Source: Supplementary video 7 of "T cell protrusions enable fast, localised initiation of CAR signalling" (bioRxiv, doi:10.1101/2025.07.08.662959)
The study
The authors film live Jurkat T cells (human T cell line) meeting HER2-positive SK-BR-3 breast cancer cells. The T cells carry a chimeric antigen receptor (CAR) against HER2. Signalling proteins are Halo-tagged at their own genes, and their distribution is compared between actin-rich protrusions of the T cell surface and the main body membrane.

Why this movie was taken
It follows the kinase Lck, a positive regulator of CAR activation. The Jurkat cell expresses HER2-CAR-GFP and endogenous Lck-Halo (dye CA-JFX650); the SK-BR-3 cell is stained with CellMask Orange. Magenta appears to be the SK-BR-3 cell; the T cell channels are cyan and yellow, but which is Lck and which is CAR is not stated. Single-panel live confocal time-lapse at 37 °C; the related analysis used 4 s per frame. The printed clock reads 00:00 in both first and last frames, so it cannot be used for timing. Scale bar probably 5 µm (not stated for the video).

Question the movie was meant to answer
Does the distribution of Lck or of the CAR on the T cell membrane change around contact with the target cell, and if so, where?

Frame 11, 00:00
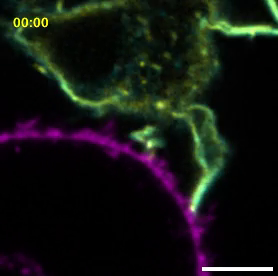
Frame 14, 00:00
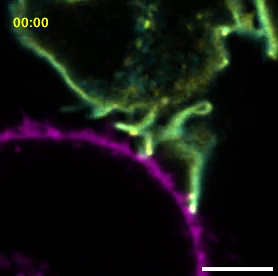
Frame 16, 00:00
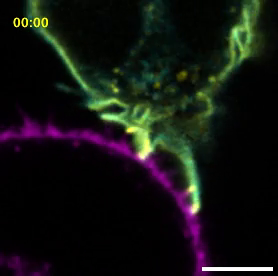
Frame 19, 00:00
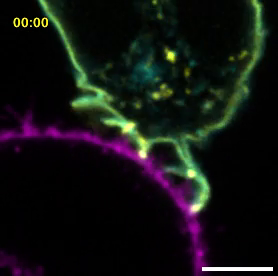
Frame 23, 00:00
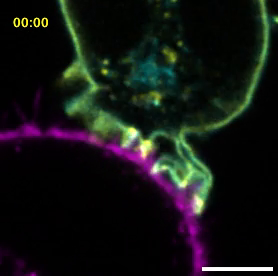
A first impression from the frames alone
A target projection carries a CAR cluster along a T cell protrusion, and the cluster later lands as a foothold. Seen: a CAR spot appears where a short SK-BR-3 projection meets the protrusion's side. The spot moves away from the protrusion tip by more than 1 µm, with target membrane under it for most of the way. It then stretches into a streak by frames 21-22 and comes down as the tip of a second arm on the target by frame 23. Lck does not gather with it. Inference: a CAR cluster can form on a target microvillus away from the target body, be moved by that microvillus, and seed a new contact. The target would then help decide where CAR clusters form and travel. Retrograde flow in the T cell with a passively dragged projection is an alternative.

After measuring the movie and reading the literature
CAR cluster slides back, target membrane thread follows
In one filmed cell pair, a spot of receptors on the engineered T cell's finger moves about 2.7 micrometres away from the fingertip in 24 seconds while a thread of cancer-cell membrane lengthens behind it; which cell supplies the force is untested.

What cannot be decided comes first. No movie labels actin, no inhibitor was used, and each film is a single plane, so which cell supplies the force is untested.

A T cell expressing a HER2-specific CAR touches a breast cancer cell with the tip of a long protrusion. At frame 12 there is one CAR spot, at that tip. At frame 13 there are two; the upper one lies where a short projection of the cancer cell meets the protrusion's side. Over 24 s the upper spot moves from 0.57 to 3.25 um from the tip, at 0.11 um/s, then halts. The target drifts by no more than 0.15 px. This is one spot in one cell pair, and the tip spot on the same protrusion does not move rearward. CAR at the moving spot rises to about twice shaft level. Lck shows no gathering, although clipped pixels make its value there rough.

The first reader suggested that the target projection carries the cluster. A target link does follow the spot as its height grows from 0.8 to 2.0 um, but the link's weakest point falls from about 75 to about 30. That resembles a thread being drawn out, though a thread leaving focus would fade too. In video 5 a CAR and ZAP-70 streak begins at a smooth target surface, and its rear end runs about 5 um along the T cell protrusion in 32 s with a thin target thread beside it. In video 8 two CAR spots also move toward the T cell, at half the speed, and target signal was already there for one. So 2 of 5 opened movies show rearward CAR movement, and one of them leans toward T cell pulling. I favour that at about 55%, with active target extension at 25%: untouched SK-BR-3 projections also change height by about 1 um in seconds.

The 'foothold' is not established. The streak at frames 21-22 ends at a new arm's tip at frames 23-24, but it lengthens at both ends while other arms enter the plane.

Fig. 4A iv marks the displaced spot with a red arrow and draws the target outline as a spike reaching it. The text reports CAR accumulating at SK-BR-3 projections, and the journal version, the nearest paper opened, suggests target protrusions may push. Neither, in the parts read, describes the movement. Inward transport of microclusters by actin flow is known in spread synapses (abstract). What remains new is a small thing: the same kind of motion on a free protrusion with a target thread attached.

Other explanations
1. A target microvillus or filopodium extends and carries the CAR cluster (about 25%). For: a target projection is at the spot from its first frame; an untouched projection at the target's upper left changed apparent height by 1.1 um in two frames (1.6, 1.8, 2.7 um at f15-17); in video 8 target signal precedes movement. Against: link fades as it lengthens; video 5 starts without a visible projection.
2. Moving contact line: the surfaces zip or tilt so the contact shifts along the protrusion and captures new CARs (about 12%). For: CAR ratio rises from 1.3 to about 2 during travel; in video 5 the shape is a growing streak. Against: in the main movie a compact spot separates from the tip (kymograph).
3. Out-of-plane structures crossing the focal plane (about 8%). For: single plane, T cell arms enter at f18-23. Against: seven near-linear positions and no target drift.
4. Display or unmixing artefact: rejected for the motion, plain in raw RGB frames; not rejected for target signal exactly under the spot.

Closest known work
Nearest opened: PMC13187322 (parts read; journal version of the source). Same: same cells, CAR accumulates at target projections, target protrusions suggested to push. Left as new: rearward displacement of the cluster and lengthening of the target link, which the passages read do not describe.
PMC12265740 (source preprint copy; text read through its DOI).
Abstracts only, not opened: PMC12936205, most antigen-engaged T cell microclusters move inward with retrograde F-actin flow, a minority outward; a spread synapse, no target thread described. PMC2912367, actin centripetal flow on patterned supported membranes; no deformable target cell. PMC2518865, virus particles move rearward along actin-rich HeLa protrusions; free particles, not receptors bound to another cell. PMC10652537 and PMC8151334, trogocytosis reviews. PMC7344305, HER2 and actin in SKBR3 cells.

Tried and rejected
Target drift as the cause: at most 0.15 px. Uncontacted target projections as a speed control: they also change height fast, so the control failed to exclude active target growth. Lck as a flow tracer: kymograph too smooth to show a slope, and no case where it would was shown, so uninformative. Lck loss at the spot in f17-18 (0.68-0.71): clipping makes it unusable. Target fragment left in the T cell after f22: near bleed level, no claim. Automatic rear-end tracking in video 5 before f11 and after f20: hardly moves or picks other structures, so only f11-19 used. At the check, too few calls remained for a further test.

